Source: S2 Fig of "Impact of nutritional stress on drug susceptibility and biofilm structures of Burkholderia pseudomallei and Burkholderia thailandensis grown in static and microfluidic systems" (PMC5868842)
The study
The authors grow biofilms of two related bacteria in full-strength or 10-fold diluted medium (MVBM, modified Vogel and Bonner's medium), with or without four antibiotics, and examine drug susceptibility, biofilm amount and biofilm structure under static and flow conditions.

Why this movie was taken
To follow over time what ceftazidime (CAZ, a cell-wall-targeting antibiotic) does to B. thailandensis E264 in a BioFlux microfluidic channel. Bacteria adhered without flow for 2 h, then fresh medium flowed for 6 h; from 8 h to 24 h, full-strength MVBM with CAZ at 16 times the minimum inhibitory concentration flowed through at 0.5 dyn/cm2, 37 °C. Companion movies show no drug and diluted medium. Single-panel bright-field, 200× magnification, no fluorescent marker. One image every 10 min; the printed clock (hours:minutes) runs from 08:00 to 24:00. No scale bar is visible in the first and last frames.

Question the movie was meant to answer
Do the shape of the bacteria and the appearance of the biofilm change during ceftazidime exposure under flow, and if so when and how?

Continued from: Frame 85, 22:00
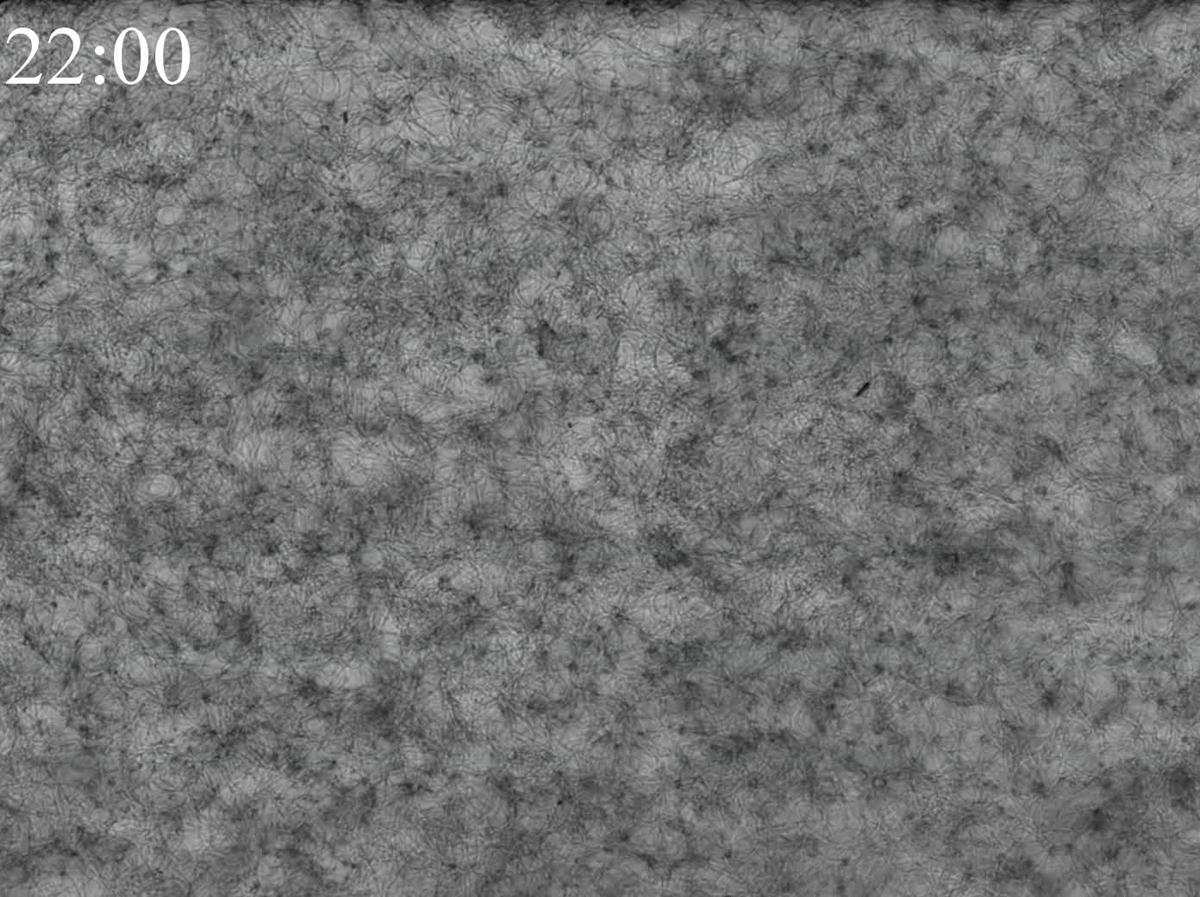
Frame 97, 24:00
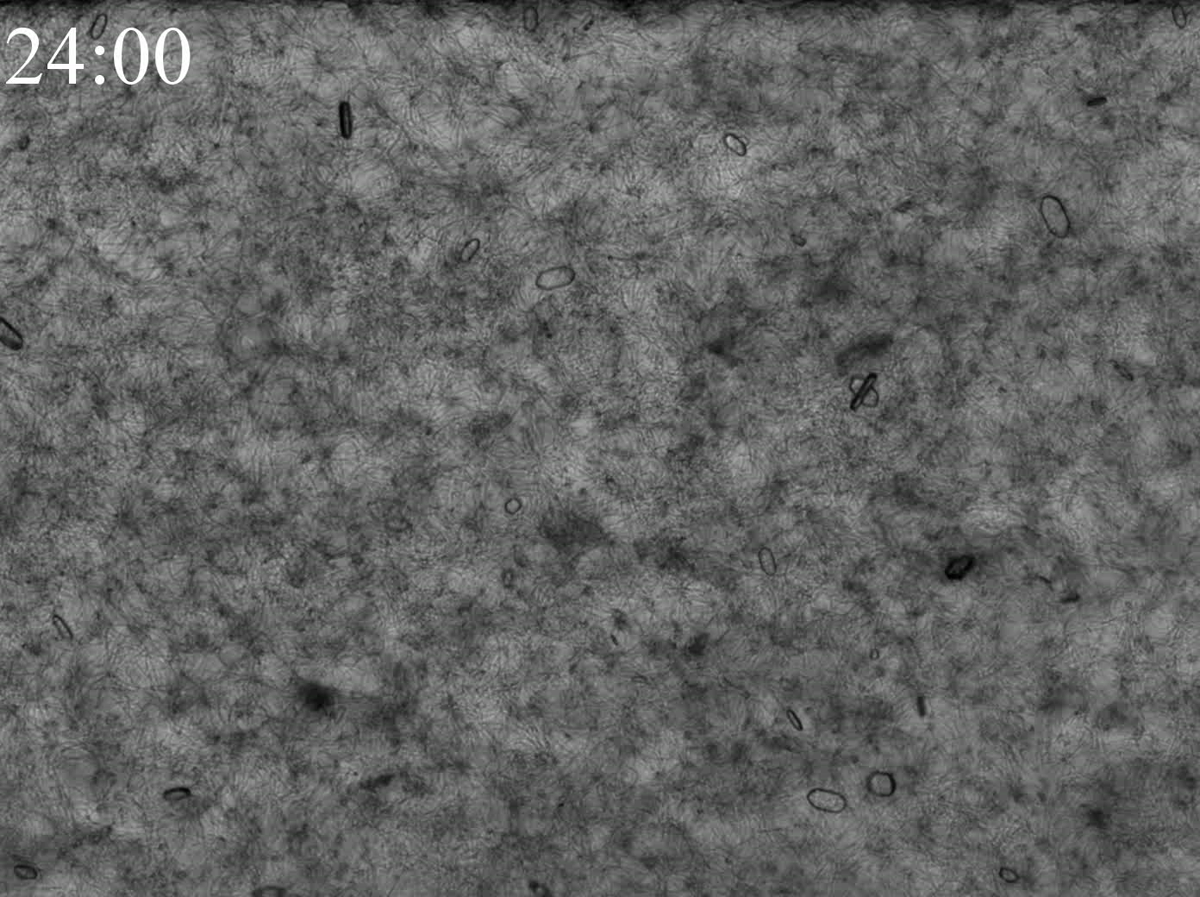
Sixteen hours into ceftazidime, the filament mat remains attached and crystals are probably growing within or on it. The few bodies seen by 22:00 become about 28 across the field by 24:00. Nearly all have appeared by 23:00, and they then mainly enlarge where they formed. Their thin oval or six-sided outlines and dark bars look like plates seen flat or edge-on. The first dark body lengthens and gains crossing plates, as a crystal would.

The growth medium is a likely source: as listed in another study it contains magnesium, ammonium, phosphate and calcium but no amino acids (PMC12716132). A local rise in pH, for example from citrate use, could precipitate magnesium ammonium phosphate. Oxalate, which other Burkholderia secrete (PMC10576180), could precipitate with calcium. No such bodies are visible at 24:00 in companion channels with the same medium but no drug, or with drug in diluted medium, so neither alone was enough there. Bright field cannot identify the mineral.

The filaments stay slender, some paler pockets fill, a few dense patches darken and the layer transmits about 14% less light than at 22:00. Overall, ceftazidime has turned short rods into an entangled mat without visible mass lysis or detachment; viability remains unknown.

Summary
*Burkholderia thailandensis* rods grow by inserting peptidoglycan along the side wall and divide by building a septum. Ceftazidime is known from other work to bind the septal enzyme PBP3 most readily, so growth can continue without division. At 08:00 short rods form a thin, incomplete layer on the channel wall. By 10:00 they are visibly longer, and by 12:00 they are slender, often curved filaments several times their starting length, crossing in a loose mesh. From about 12:30 crossings thicken into tangles. By 16:00 the mesh is a layered mat with knots from which filaments radiate, and these enlarge mostly in place through 18:00, probably because lengthening cells buckle and entangle. From 20:00 to 24:00 knots broaden and merge while paler pockets partly fill. From about 21:30 faceted bodies, probably crystals, grow in the mat and number about 28 by 24:00. The mat stays attached throughout, with no visible mass lysis, although viability is unknown.

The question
Yes: both cell shape and biofilm appearance change. Rods lengthen within two hours of ceftazidime (10:00) and are unmistakable filaments by 12:00. The biofilm goes from a thin layer of short rods (08:00) through an open mesh (12:00) to a knotted mat (16:00–20:00), then a denser, patchy mat bearing probable crystals (24:00). The drug-free companion movie keeps short rods while they remain resolvable, yet also thickens into dense patches. Filament shape and the fibrous texture are therefore drug-associated, whereas thickening and patchiness alone are not. With drug in diluted medium, cells also filament but hours later and stay a thin mesh, so nutrients probably set the pace. How is answered only partly: filamentation fits PBP3 inhibition, but bright field shows neither septa, matrix nor survival, and overlap hides individual cells after about 18:00. Light through the layer halves by 24:00, against a fall of about 40% without drug. This probably reflects thickening rather than lamp fading, since light outside the drug-free channel changes little, but filaments and rods scatter differently, so the two biomasses cannot be compared.

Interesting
1. Probable crystals grow where they first appear, from 21:30 and mostly by 23:00. None is visible in the drug-free or diluted-medium companions, so they may need both the rich medium and drug-treated cells, although one channel of each is thin evidence. The medium supplies magnesium, ammonium, phosphate and calcium (PMC12716132), so a local pH change or secreted oxalate could precipitate salts. I am fairly sure they are crystals, unsure of their composition. Raman spectroscopy, pH measurement and a cell-free channel with the same medium and drug would test this.

2. Knots form at filament crossings and persist for hours. Entanglement may anchor the mat against flow, so filamentation could help cells stay attached. In-place growth is well supported; the mechanical benefit is a guess, and drug-free short rods also build dense patches that resist the flow. Confocal tracking of sparsely labelled cells, DNase or matrix-degrading enzymes, and stepped shear would test it.

3. Filaments stay slender, without obvious widespread bulging, at 16 times the MIC. In broth, susceptible *B. pseudomallei* strains differ: some stay filamentous in ceftazidime while another lyses after about eight hours (PMC7364477). Side-wall enzymes may escape inhibition here, or β-lactamase may lower the local drug concentration. Shape retention is fairly clear, its cause is not. Fluorescent D-amino acids, penicillin-binding-protein labelling, β-lactamase mutants, and viability staining with regrowth after drug removal would help separate these possibilities.

